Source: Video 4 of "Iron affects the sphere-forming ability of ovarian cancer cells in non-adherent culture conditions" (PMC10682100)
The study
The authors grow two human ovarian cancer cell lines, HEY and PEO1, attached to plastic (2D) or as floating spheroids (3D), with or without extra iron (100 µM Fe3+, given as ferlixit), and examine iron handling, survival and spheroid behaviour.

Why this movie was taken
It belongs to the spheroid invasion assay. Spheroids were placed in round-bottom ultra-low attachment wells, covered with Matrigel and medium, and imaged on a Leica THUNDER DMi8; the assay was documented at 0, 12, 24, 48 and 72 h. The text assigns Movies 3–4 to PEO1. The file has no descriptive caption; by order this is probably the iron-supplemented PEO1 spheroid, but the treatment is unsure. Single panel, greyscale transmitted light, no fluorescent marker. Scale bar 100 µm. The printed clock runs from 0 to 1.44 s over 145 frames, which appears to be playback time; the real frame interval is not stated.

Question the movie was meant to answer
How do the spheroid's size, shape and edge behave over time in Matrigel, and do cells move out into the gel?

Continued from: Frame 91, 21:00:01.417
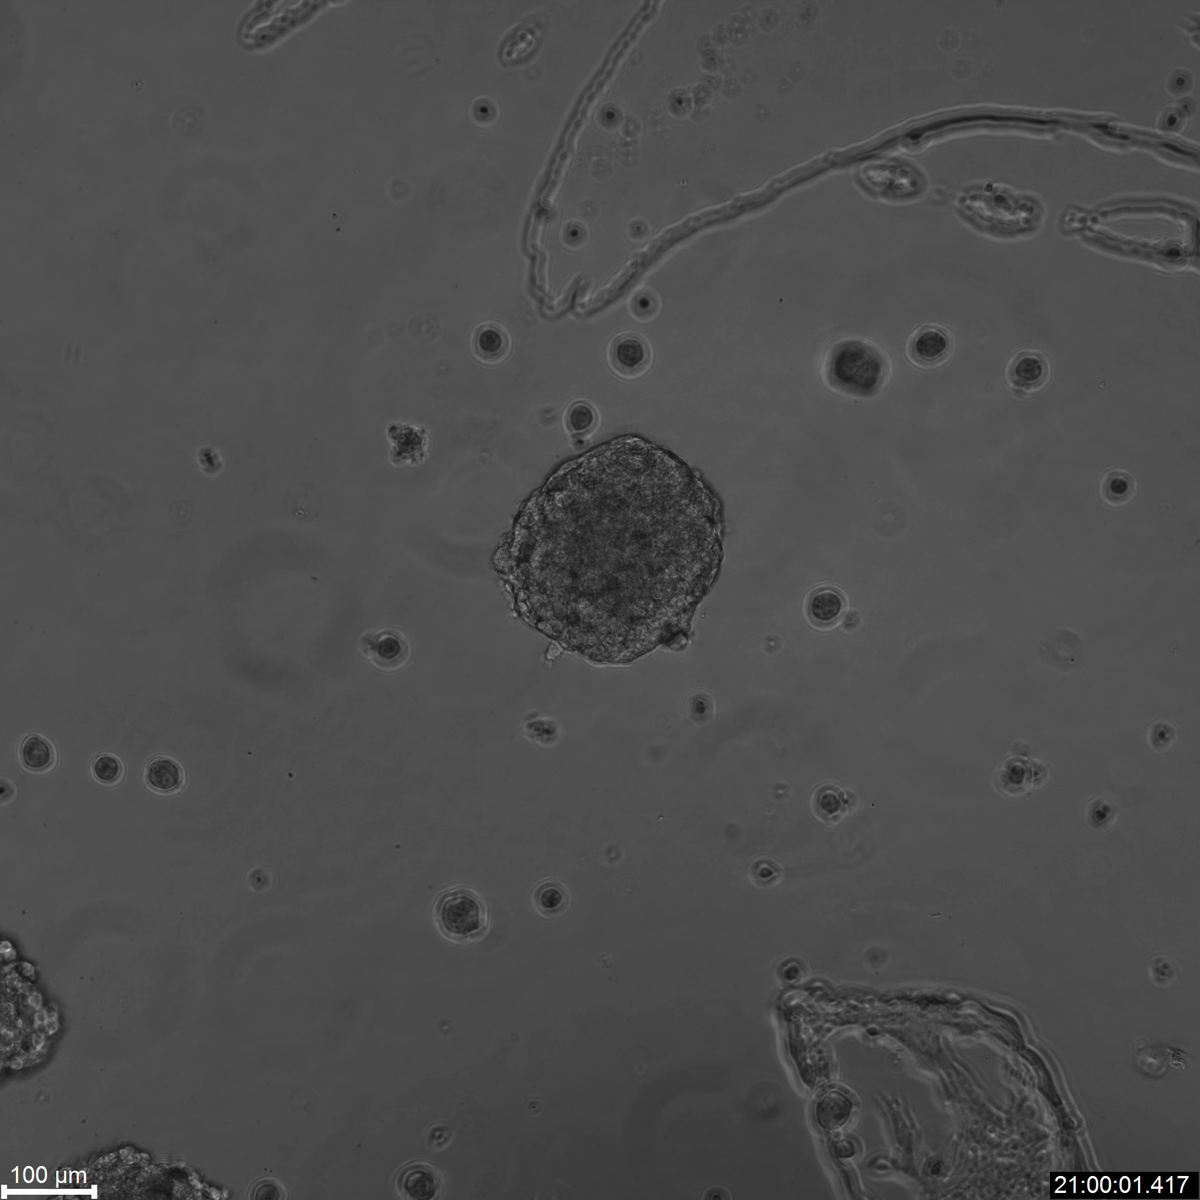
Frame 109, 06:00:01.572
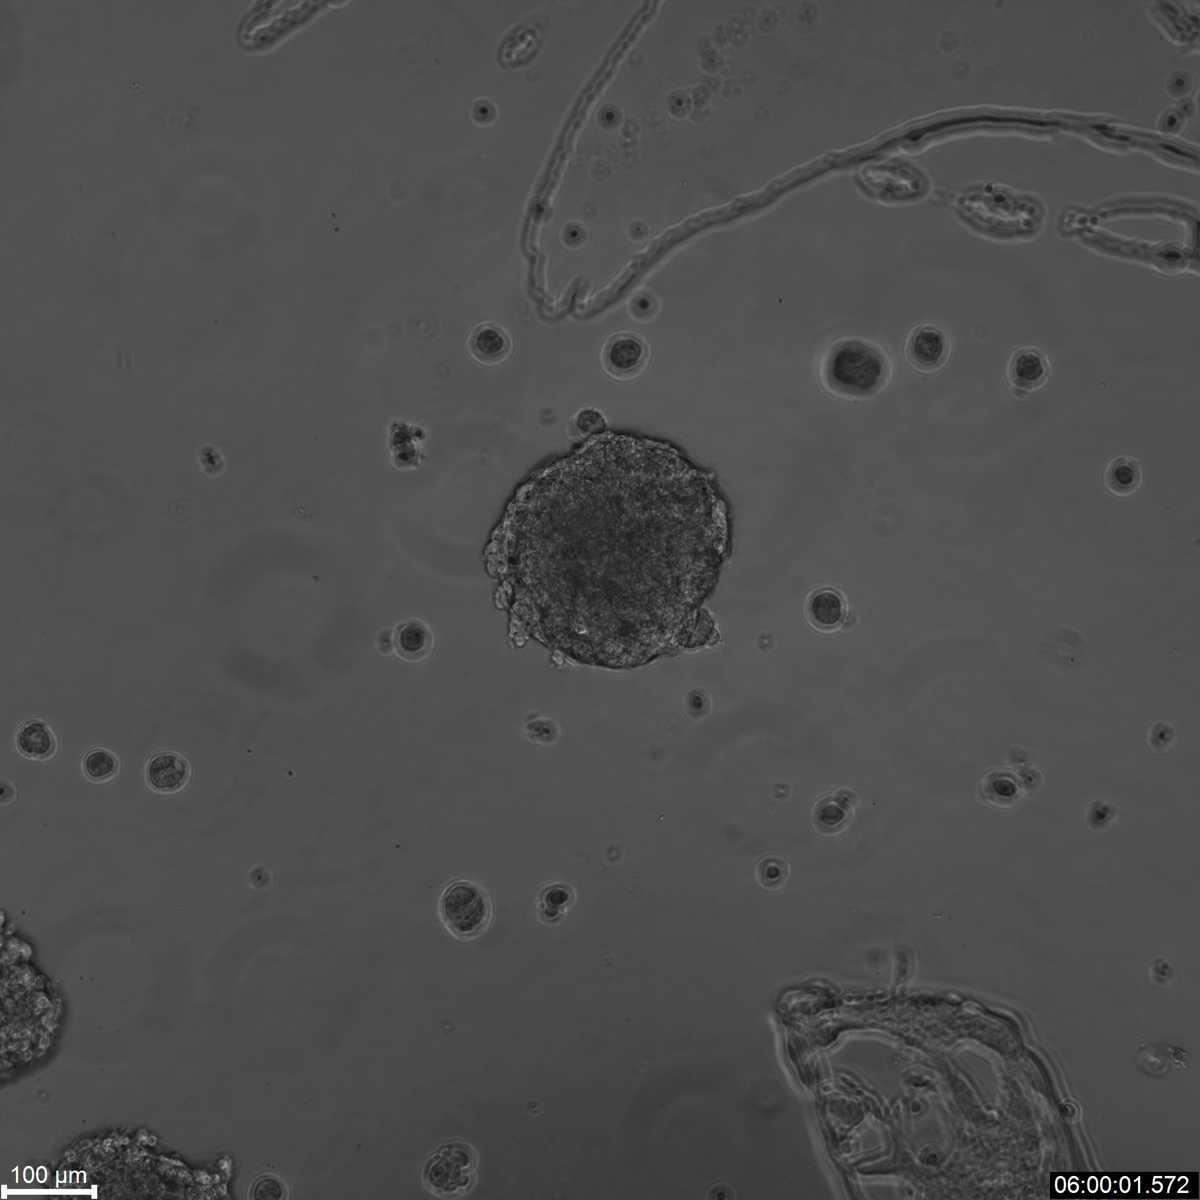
The PEO1 spheroid keeps growing at the same steady pace, while its rim loosens locally without releasing cells. By 54 h it reaches about 255 µm, adding roughly 17% in area; its diameter still gains about 2 µm/h, as it has since about 18 h. From about 49 h, several rounded, cell-sized bumps with fine spikes build up along one flank, and the clump in the opposite notch enlarges into a multicellular lobe, favouring local proliferation over the death of a single rim cell. Growth crowding weakly held outer cells outward probably explains this, though some could be extruding. No elongated strand leads from the spheroid into the gel.

A loose body nearby comes into contact with its surface by about 52.5–54 h, partly as the spheroid expands, and another small body beside the flank begins to close in, by about 25 µm after 49 h. From the sheet in the enclosed patch, a second protrusion crosses the border at about 52.5 h and forms a stalk some 40–50 µm long by 54 h, still attached.

The formerly migrating cell appears as a doublet at 46.5–48 h, then as one rounded body by 49.5 h. It may have divided after rounding, with the daughters now compacted or overlapping. Another separate body remains ragged and fragmented, probably dead.

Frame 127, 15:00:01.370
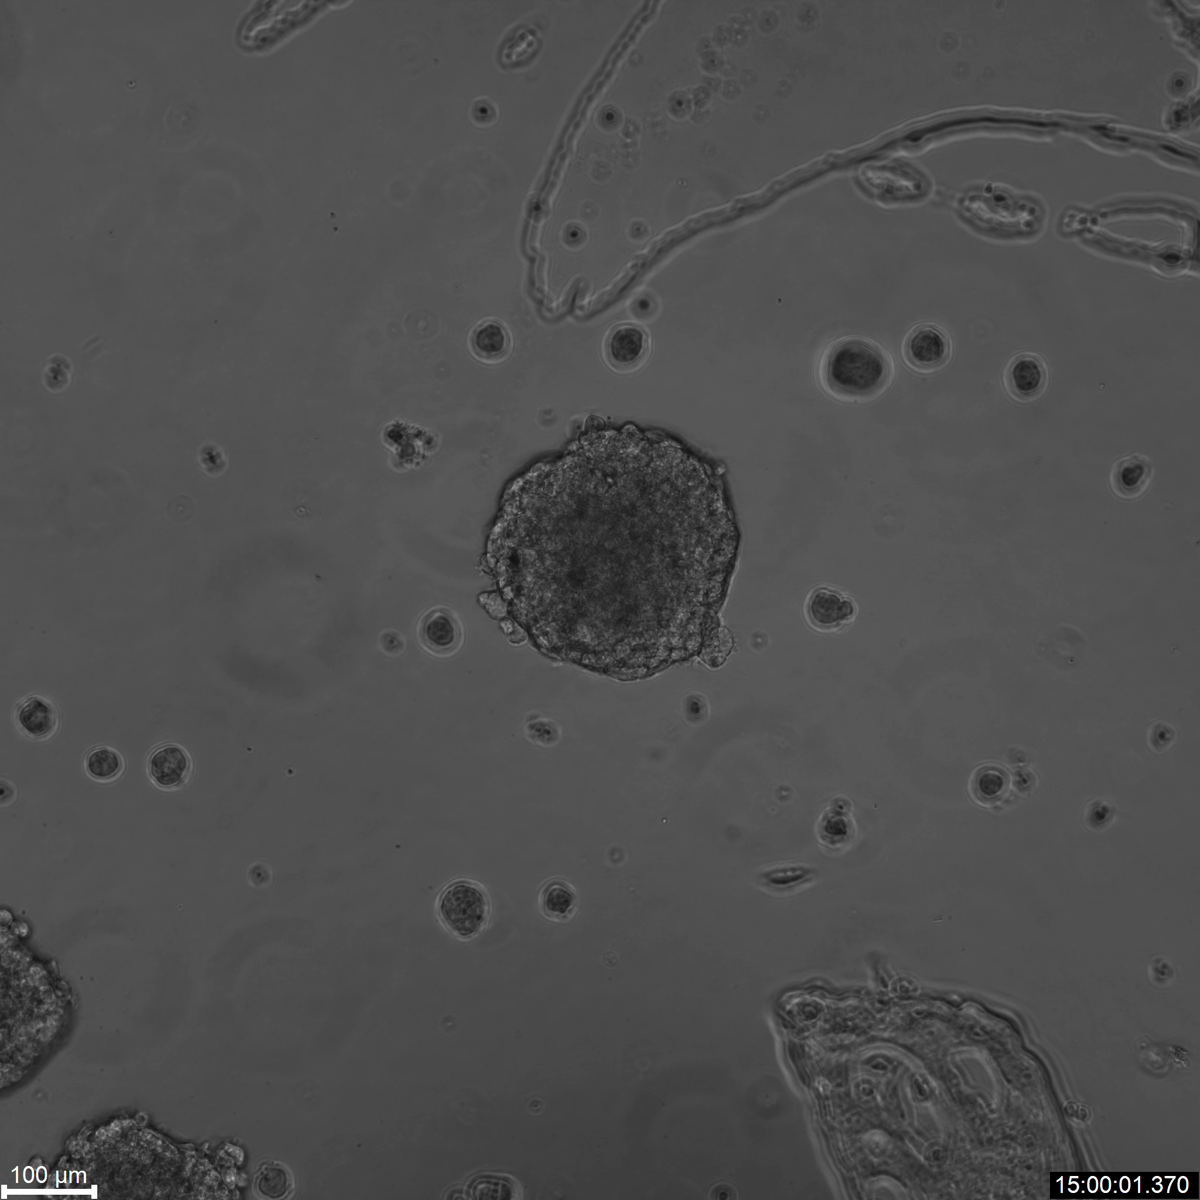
The PEO1 spheroid begins to absorb a neighbour while continuing to grow, probably mainly by division. By 63 h it measures about 270 µm across, adding roughly 15% in area. The loose body on its surface stays rounded until about 61 h, then sinks partly into the rim but still stands out as a low dome at 63 h, so outer cells can still form adhesive contacts. Part of one flank has also evened out, suggesting that expansion or tightening drew some bumps back in. A few rounded cells still hang there, and the opposite lobe is rounder and more bulbous. None departs or forms a strand.

The stalk pushed out from the sheet-filled patch does not become a second emigrant: cells round up along it and it stays tied to the border, so crossing the edge does not ensure escape. The small body beside the spheroid's flank closes in by about 30 µm, fastest between 58.5 and 61.5 h, probably by crawling, though local gel tension could pull it. The former migrator, rounded since 45 h, extends from about 62.5 h and becomes spindle-shaped by 63 h, suggesting renewed polarization. A tumbling cluster of a few cells enters from the field's edge and shifts about 90 µm in 6 h, but a rod-like particle near it drifts too, so passive movement is possible. The ragged body spreads into more fragments, consistent with death.

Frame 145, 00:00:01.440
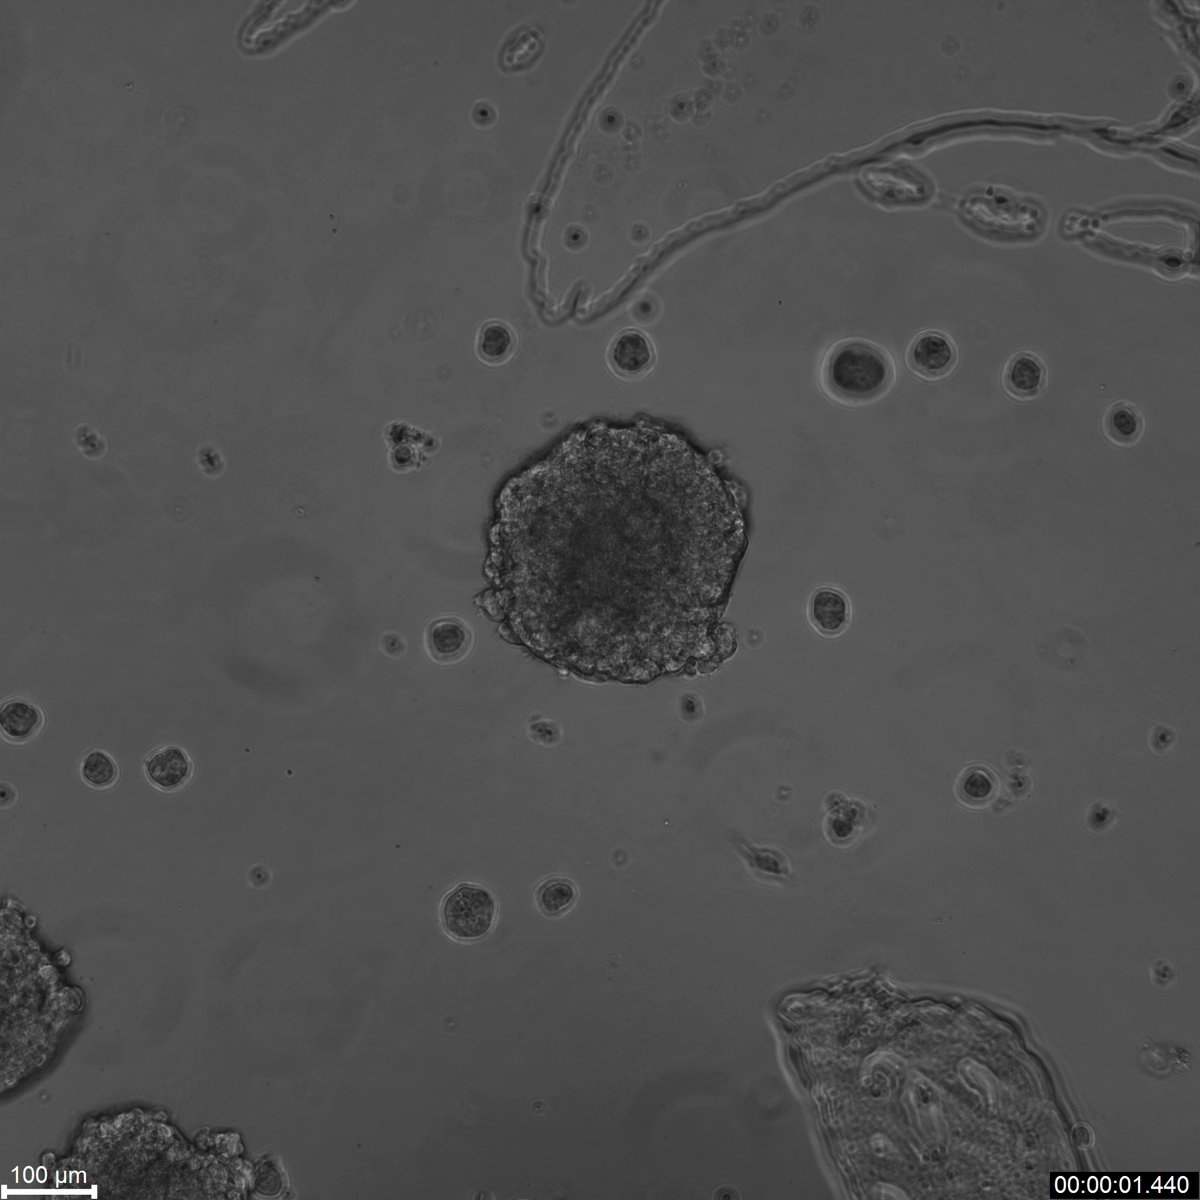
The PEO1 spheroid ends the movie still cohesive, and its expansion now slows for the first time. By 72 h it measures about 280–285 µm across, up roughly 10% in area over 9 h, as the gain in diameter falls from about 2 to 1.5 µm/h, perhaps because nutrients, crowding or gel resistance limit growth. The neighbour that was a dome on the rim lies within the outline by about 67.5 h, completing its capture. Some flank bumps are drawn closer to the rim while one keeps fine spikes, and the multicellular lobe broadens where it joins the main mass, so contacts still resist shedding. The dark core may simply be thicker tissue and cannot establish necrosis. Projected area has grown about 3.2-fold since the start, without a visible invasive strand from the spheroid.

Elsewhere, the stalk on the patch's border shortens and rounds up, and by 72 h the sheet behind it pushes the border out as a broad, blunt bulge. The spindle cell that came from this patch extends a long, thin process by about 66 h, then shortens and thickens, yet shifts only about 30 µm overall, so polarity here does not bring fast migration. Another separate body moves about 55 µm and rounds up. The small body approaching the spheroid's flank has stalled short of contact. A separate round body shows several cell-sized internal outlines, consistent with a small growing colony.

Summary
PEO1 cells in the spheroid behave here as a cohesive, growing tissue: cell adhesion holds them together, probable division adds mass, and surface tension keeps the mass round. At 0 h the spheroid is a knobbly cluster of about 160 × 185 µm. By 18 h its cells have merged their outlines, drawn in a blunt lobe and probably incorporated two loose neighbours, probably through cadherin junctions and cortical actomyosin. From 18 to 63 h the diameter then rises almost steadily, by about 2 µm/h: about 205 µm at 27 h, 225 µm at 36 h, 255 µm at 54 h and 270 µm at 63 h. Only the last 9 h are slower, ending at 280–285 µm. From about 30 h the rim roughens again into attached buds, fine spikes and a multicellular lobe, probably where growth outpaces local tension. Another neighbour docks by 54 h and is absorbed by about 67.5 h. Away from the spheroid, cells in an enclosed patch spread into a sheet that releases one migrating cell at about 37 h. Other separate cells enlarge as rounded colonies, and at least one body breaks into fragments, probably by death.

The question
The movie answers the size, shape and edge part clearly. Projected area grows about 3.2-fold over 72 h (nearly sixfold in volume if the body stays round), and the edge goes from knobbly (0 h) to smooth (18 h) to uneven again (36, 54 and 72 h). It answers the invasion part only partly. No strand or departing cell is visible from the spheroid through 72 h, so it expands rather than visibly invading, but a single focal plane could miss cells leaving above or below. A cell does move out into the surroundings, but from the spread sheet: it crosses the patch's border and travels about 200 µm in 7 h. A second protrusion there, from 52.5 h, never detaches. The movie alone says nothing about iron. The companion Movie 3 also shows a cohesive, budding mass that grows more than threefold, but neither file states its treatment and one spheroid each is no test. Growth is inferred from projected area.

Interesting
1. PEO1 cells may invade from a sheet more readily than from a sphere. In the enclosed patch, a few rounded cells at 0 h are spreading by 18 h, reach the border by 27 h, send out one cell at about 37 h and form a nearly continuous sheet by 72 h, while the spheroid releases none. The events are clear; the cause, such as integrin grip on an exposed surface, is a guess, and only one cell left. Matrigel with engineered gaps, z-stacks and integrin blocking would test it.

2. The small body beside the flank approaches the spheroid by about 60 µm between 49 and 72 h, while a small companion body barely moves. That favours crawling over gel tension, and could mean attraction. With one example, confidence is low. Tracking many cells with gel-embedded beads would test it.

3. The rim smooths before it buds again, and from about 41 h its outer cells carry fine spikes, yet none leaves. Growth may overtake surface tension while junctions still restrain cells that already probe the gel. Confidence is moderate, since focus also changes. Membrane, E-cadherin and cell-cycle reporters, with mild myosin or proliferation inhibition, would separate overgrowth from extrusion and held-back invasion.

